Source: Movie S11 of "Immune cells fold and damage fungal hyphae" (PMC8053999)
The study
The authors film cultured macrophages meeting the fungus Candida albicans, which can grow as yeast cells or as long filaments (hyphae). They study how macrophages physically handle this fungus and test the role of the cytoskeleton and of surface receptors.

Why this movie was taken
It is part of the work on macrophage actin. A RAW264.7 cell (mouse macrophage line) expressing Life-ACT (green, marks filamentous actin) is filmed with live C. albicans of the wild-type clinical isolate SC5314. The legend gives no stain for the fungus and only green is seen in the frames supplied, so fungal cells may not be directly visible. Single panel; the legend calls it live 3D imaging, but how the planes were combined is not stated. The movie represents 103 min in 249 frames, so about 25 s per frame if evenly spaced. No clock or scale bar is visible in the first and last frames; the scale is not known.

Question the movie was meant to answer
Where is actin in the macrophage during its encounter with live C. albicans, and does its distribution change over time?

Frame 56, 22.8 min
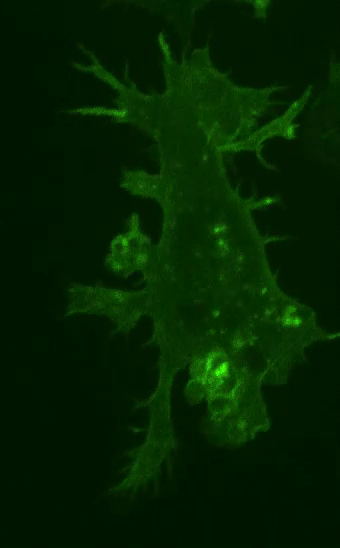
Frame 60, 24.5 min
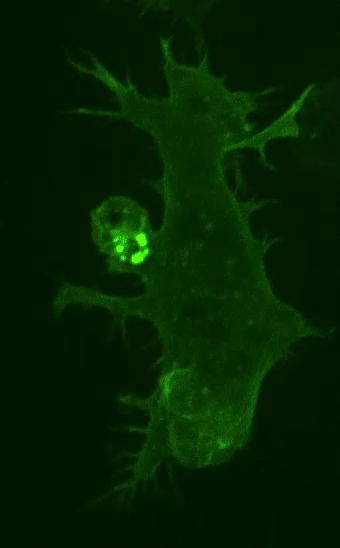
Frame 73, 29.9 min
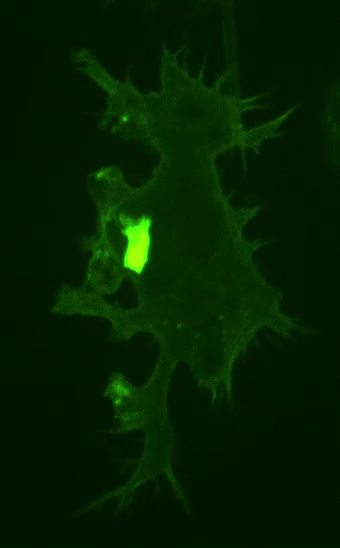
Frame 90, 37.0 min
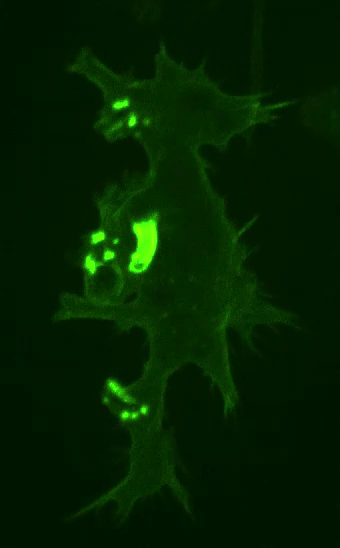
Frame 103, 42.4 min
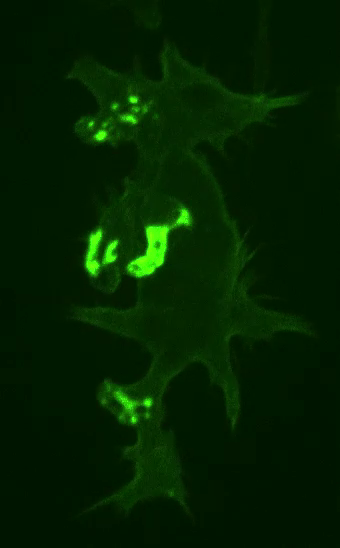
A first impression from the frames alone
A straight actin-coated rod appears to bend without lengthening much. Seen: at 29.1-35.3 min the block is a nearly straight, blunt rod of roughly constant width, kinked at 32.0 min. By 38.2-42.4 min its far half points outward and makes a clear elbow, yet by eye the length along the rod at 41.1 min is close to that at 35.3 min. If actin were only spreading along an already bent object, the straight part should stay and a new limb be added. Here a part that was straight seems to swing round. Inference: this may be a hypha being bent inside the macrophage as the actin coat tightens, which would revise my earlier statement that bending itself was not seen. Uneven assembly and loss, or rotation of a curved object in depth, could look similar, and no fungus is visible.

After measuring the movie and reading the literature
Actin-coated rod in macrophage swings, then curves
In one macrophage meeting a fungus, one bright actin sleeve lengthens, shifts one way and then swings back, and ends as an elbow of nearly unchanged length; a fungal filament inside may have been pivoted or bent, but it cannot be seen.

The fungus is not labelled, no z-planes are supplied and no inhibitor was applied to this event, so whether a hypha bent, and why, is untested. What follows concerns one actin sleeve in one macrophage; of three coated objects measured in that cell, one shows an ordered swing, the other two being too punctate for a strong test.

At about 28 min the macrophage gathers a dense actin sleeve in its left flank. The first reader saw it turn from rod to elbow at unchanged length. The shape change is real. The sleeve first grows from 42 to about 60 px by f78, then mostly keeps 59-65 px until f104, with excursions to 75. Between f75 and f83 its lower half stays while its upper half shifts left, partly by widening. Between f83 and f103 the upper half moves right by 29 px while the lower-left tip hardly moves. Horizontal drift of nearby cell parts is negligible. Fits checked on synthetic rods give a turn near zero early and 62-99 degrees at f96-103, but smaller turns at a higher threshold.

Actin spreading on a stationary object fits poorly, since both edges of the upper arm move right. In-plane rotation explains much: overlap rises from 0.16 to 0.79, against 0.87-0.89 for frames two apart. Pivoting, some bending, sleeve migration and tilt in depth all remain open.

Puncta that become two parallel actin rails appear on the left by f80-84, and later join the sleeve in a U. If they coat the same fungus, it was curved before the late elbow. The outer rail hardly turns; the inner rail's axis turns the opposite way as it grows. The early sleeve lies off the later track in both halves, including the half that did not swing, so that comparison is not decisive.

In S10 a labelled fixed hypha gains a sleeve without obvious bending. In S4 a RAW cell hooks a live hypha, without an actin channel. Neither repeats the event. The source paper reports folding that needs actin and myosin II, with rings at some folds, and its S11 legend mentions only dynamic actin and an emerging hypha. Earlier work found such cuffs stable and non-contracting for 90 min.

Best reading, at about even odds: a coated hypha pivoted about its lower end, with bending possible. New is only this single time course, a modest case of known hyphal handling.

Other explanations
1. True bending of an originally straight hypha (first reader). For: straight early, upper half displaced over a fixed lower half, curvature rises on a length plateau, late shape not matched rigidly. Against: no fungal channel, second-limb puncta by f80-84, curvature depends on threshold, rigid rotation already explains much. About 0.2 as main event; some bending as a component about 0.4.

2. Actin only spreading or retracting on a fixed bent object. For: lower end creeps to the rails; phase 1 widens; cuffs turn over (PMC5897098). Against: in phase 2 both edges of the upper arm move right (row 235: 107-141 at f83 to 146-166 at f103). About 0.15.

3. Tilt in depth of a curved object, or changed projection. For: projection method unstated, no z-data; turn is fairly steady around -40 in much of f80-95 while tilt changes over 40 deg. Against: fairly stable length and width. About 0.15.

4. Drift, splice or clipping. Checks argue against the first two for the horizontal swing; clipping hides internal marks.

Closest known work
Nearest: PMC8053999 (source, opened in part): macrophages fold live and fixed hyphae; actin, myosin II, rings at some folds. Left as new: only the time course of one sleeve in S11 that shifts, swings back and curves; no fungus shown.
PMC5897098 (opened by keywords): actin cuffs on C. albicans hyphae in RAW-Dectin1 cells, stable at least 90 min without contracting, with turnover; no swinging in returned passages.
PMC10581180 (opened by keywords): actin rings, Cx43 and Arp2 at folding sites; no swing in returned passages.
PMC3694848 (abstract only): BTK/Vav1 at cuffs.

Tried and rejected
Two-segment bend angle: flares flip end points. First curved fit: stuck at zero curvature and timed out; replaced by a check. Fungal shadow: no reliable outline. Holes as fixed marks: transient, clipped. Axis of the upper and lower clusters: too punctate to follow; the whole-box axis of the main sleeve there is contaminated by flares and neighbours at late frames. Searches on reorientation: nothing close. S10 judged by eye only; its signal is lost late.

